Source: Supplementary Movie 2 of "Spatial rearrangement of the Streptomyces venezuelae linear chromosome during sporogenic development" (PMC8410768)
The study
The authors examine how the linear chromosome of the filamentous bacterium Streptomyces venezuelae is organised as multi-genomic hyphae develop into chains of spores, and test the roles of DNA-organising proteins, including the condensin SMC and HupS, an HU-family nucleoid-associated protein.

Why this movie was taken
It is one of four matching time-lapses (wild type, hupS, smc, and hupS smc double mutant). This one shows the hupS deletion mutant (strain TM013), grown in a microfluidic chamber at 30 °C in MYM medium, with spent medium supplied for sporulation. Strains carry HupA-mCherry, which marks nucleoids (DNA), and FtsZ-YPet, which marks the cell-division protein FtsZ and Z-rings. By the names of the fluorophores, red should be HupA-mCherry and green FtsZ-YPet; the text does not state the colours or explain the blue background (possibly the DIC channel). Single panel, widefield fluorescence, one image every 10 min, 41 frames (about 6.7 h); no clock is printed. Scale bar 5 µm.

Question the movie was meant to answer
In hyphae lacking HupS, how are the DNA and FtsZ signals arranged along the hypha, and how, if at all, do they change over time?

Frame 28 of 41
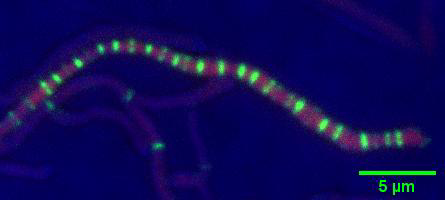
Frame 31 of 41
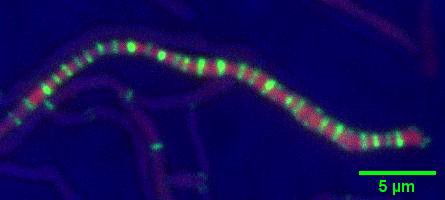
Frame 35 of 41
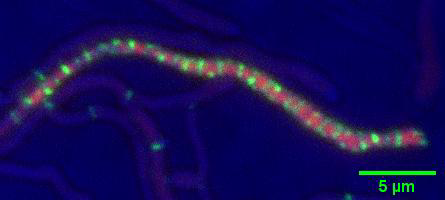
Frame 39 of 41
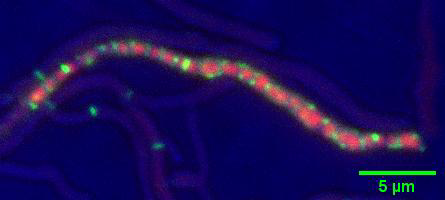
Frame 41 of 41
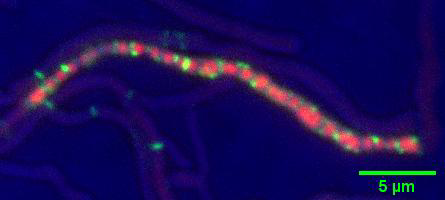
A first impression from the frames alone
DNA blocks that were partly split coalesce again. Seen: in frames 31-35 the wide interval holds a two-lobed HupA-mCherry signal, which becomes one large oval by frames 37-41. Further toward the base, a late rung carries one-sided FtsZ spots in frames 35-38. HupA-mCherry then becomes continuous across that position as an elongated block in frames 39-41. Inference: partitioning is reversible until a septum closes. Where a ring fails, neighbouring genomes may relax or be drawn back together. Final uneven nucleoids would then partly reflect lost separation, not only initial missegregation.

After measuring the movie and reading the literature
A half-split DNA block rounds up again
In 1 of 20 pre-spore intervals of one Streptomyces hypha lacking HupS, a shallow dip in the DNA signal beside a weak, short-lived division-protein signal filled in while the gaps on either side deepened, so two barely resolved DNA lobes became one block.

When Streptomyces sporulates, dozens of chromosomes in one hypha condense into beads while FtsZ rings form between them. The first reader saw two places in a hupS hypha where half-split DNA seemed to join again. One of the two holds up, and it is 1 clear case among 20 intervals in a single hypha.

Two decisive tests are missing: a membrane dye to show whether a septum closed, and ParB foci to count genomes. The movie's blue channel could not stand in for the first.

What is seen: the widest interval is about 2 µm, twice its neighbours, with about 2.6 times the HupA signal of a short interval. In frames 29-33 its DNA signal has a valley of 7-12%, gone at frame 34 and near zero afterwards, at four extraction settings. It fills before any pixel there saturates, and neighbouring gaps deepen meanwhile, which excludes simple blur. A weak lateral FtsZ signal lies there, clearest in frames 32-33.

What counts against it: a second tracking pipeline missed the valley, a faint residue remains at frame 38, and my noise simulation proved lenient, passing trivial dips elsewhere. So I rely on size: 0.107 against 0.011-0.032 at five ordinary sites. Two dim basal intervals show dips that weaken without clearly vanishing; they are ambiguous.

The second named site fails. Its late one-sided FtsZ spots are real, but the DNA beneath was hardly divided (0.041) and was continuous before the spots peaked.

What is not tested is the cause. The valley was shallow, so these were two condensation maxima in continuous signal, not demonstrated separate chromosomes. The simplest account is an undivided, probably multi-genome compartment whose DNA went on condensing into one body. Genuine reversal of partition remains possible but is the less likely reading, and FtsZ loss may be cause, consequence or bystander.

The same test found 0 of 15 intervals in wild type, 0 of 11 in smc and 0 of 11 in hupS smc. Wild type had no long interval, and there is one hypha per strain, so nothing can be said about HupS specificity.

The paper reports larger nucleoids and elongated spores in these mutants and attributes the latter to ring positioning and stability. Supplementary Fig. 7C prints this very hypha, ending with the single oval, without comment on its history. The SepH paper shows missing rings leaving large compartments. Only the brief two-lobed stage is new.

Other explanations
1. True reversal of partition (two separated genomes drawn back together), about 0.10. For: the minimum filled. Against: the gap never fell below about 80% of the brighter lobe, so separation was never shown; 1 of 2 named sites; none in other movies.
2. Noise, compression or green-to-red crosstalk, about 0.12. For: red is weak and blocky before frame 34; the noise model is lenient; one pipeline missed the dip. Against: five consecutive frames and at least three times the dip at ordinary sites; bright FtsZ at s=253 gives no comparable dip.
3. Gap persists but is hidden by haze, focus, rotation or brighter HupA, about 0.08. For: residual at frame 38; a thin septum is below resolution. Against: filled before clipping while neighbours deepened.

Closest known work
Nearest: PMC7968930 (SepH; opened, passages): S. venezuelae time-lapse where rings fail to form and leave larger spore-like compartments; it also cites dynAB mutants whose assembled rings destabilise. Same: missing ring, large compartment. Left as new here: only the brief two-lobed HupA stage and its filling, in one interval.
PMC8410768 (source, opened): long spores and large nucleoids in hupS; does not follow nucleoid splitting in time.
PMC4852455 (ParA/ParB; opened, passages): irregular rings and unsegregated nucleoids in parB; no re-joining in the passages read.
PMC11229371 (CobB1/HupS; opened, passages): static nucleoid areas; cites no segregation defect in hupS.
PMC4852450 (SepG; abstract opening only): nucleoid organisation and septation.
Nucleoid fusion after chloramphenicol is from memory; a check found no paper on it.

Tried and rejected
Saturation and defocus (blur model) as full explanations. Fixed-arm 'reversal' scan, dropped because it flags nucleoid edges. Blue channel for constriction, uninformative. Noise-simulation p values, dropped because they also flag trivial dips. Second named merging site. Intervals at 312 and 342 kept as ambiguous, not counted; those at 264 and 368 rejected as frame-27 effects.

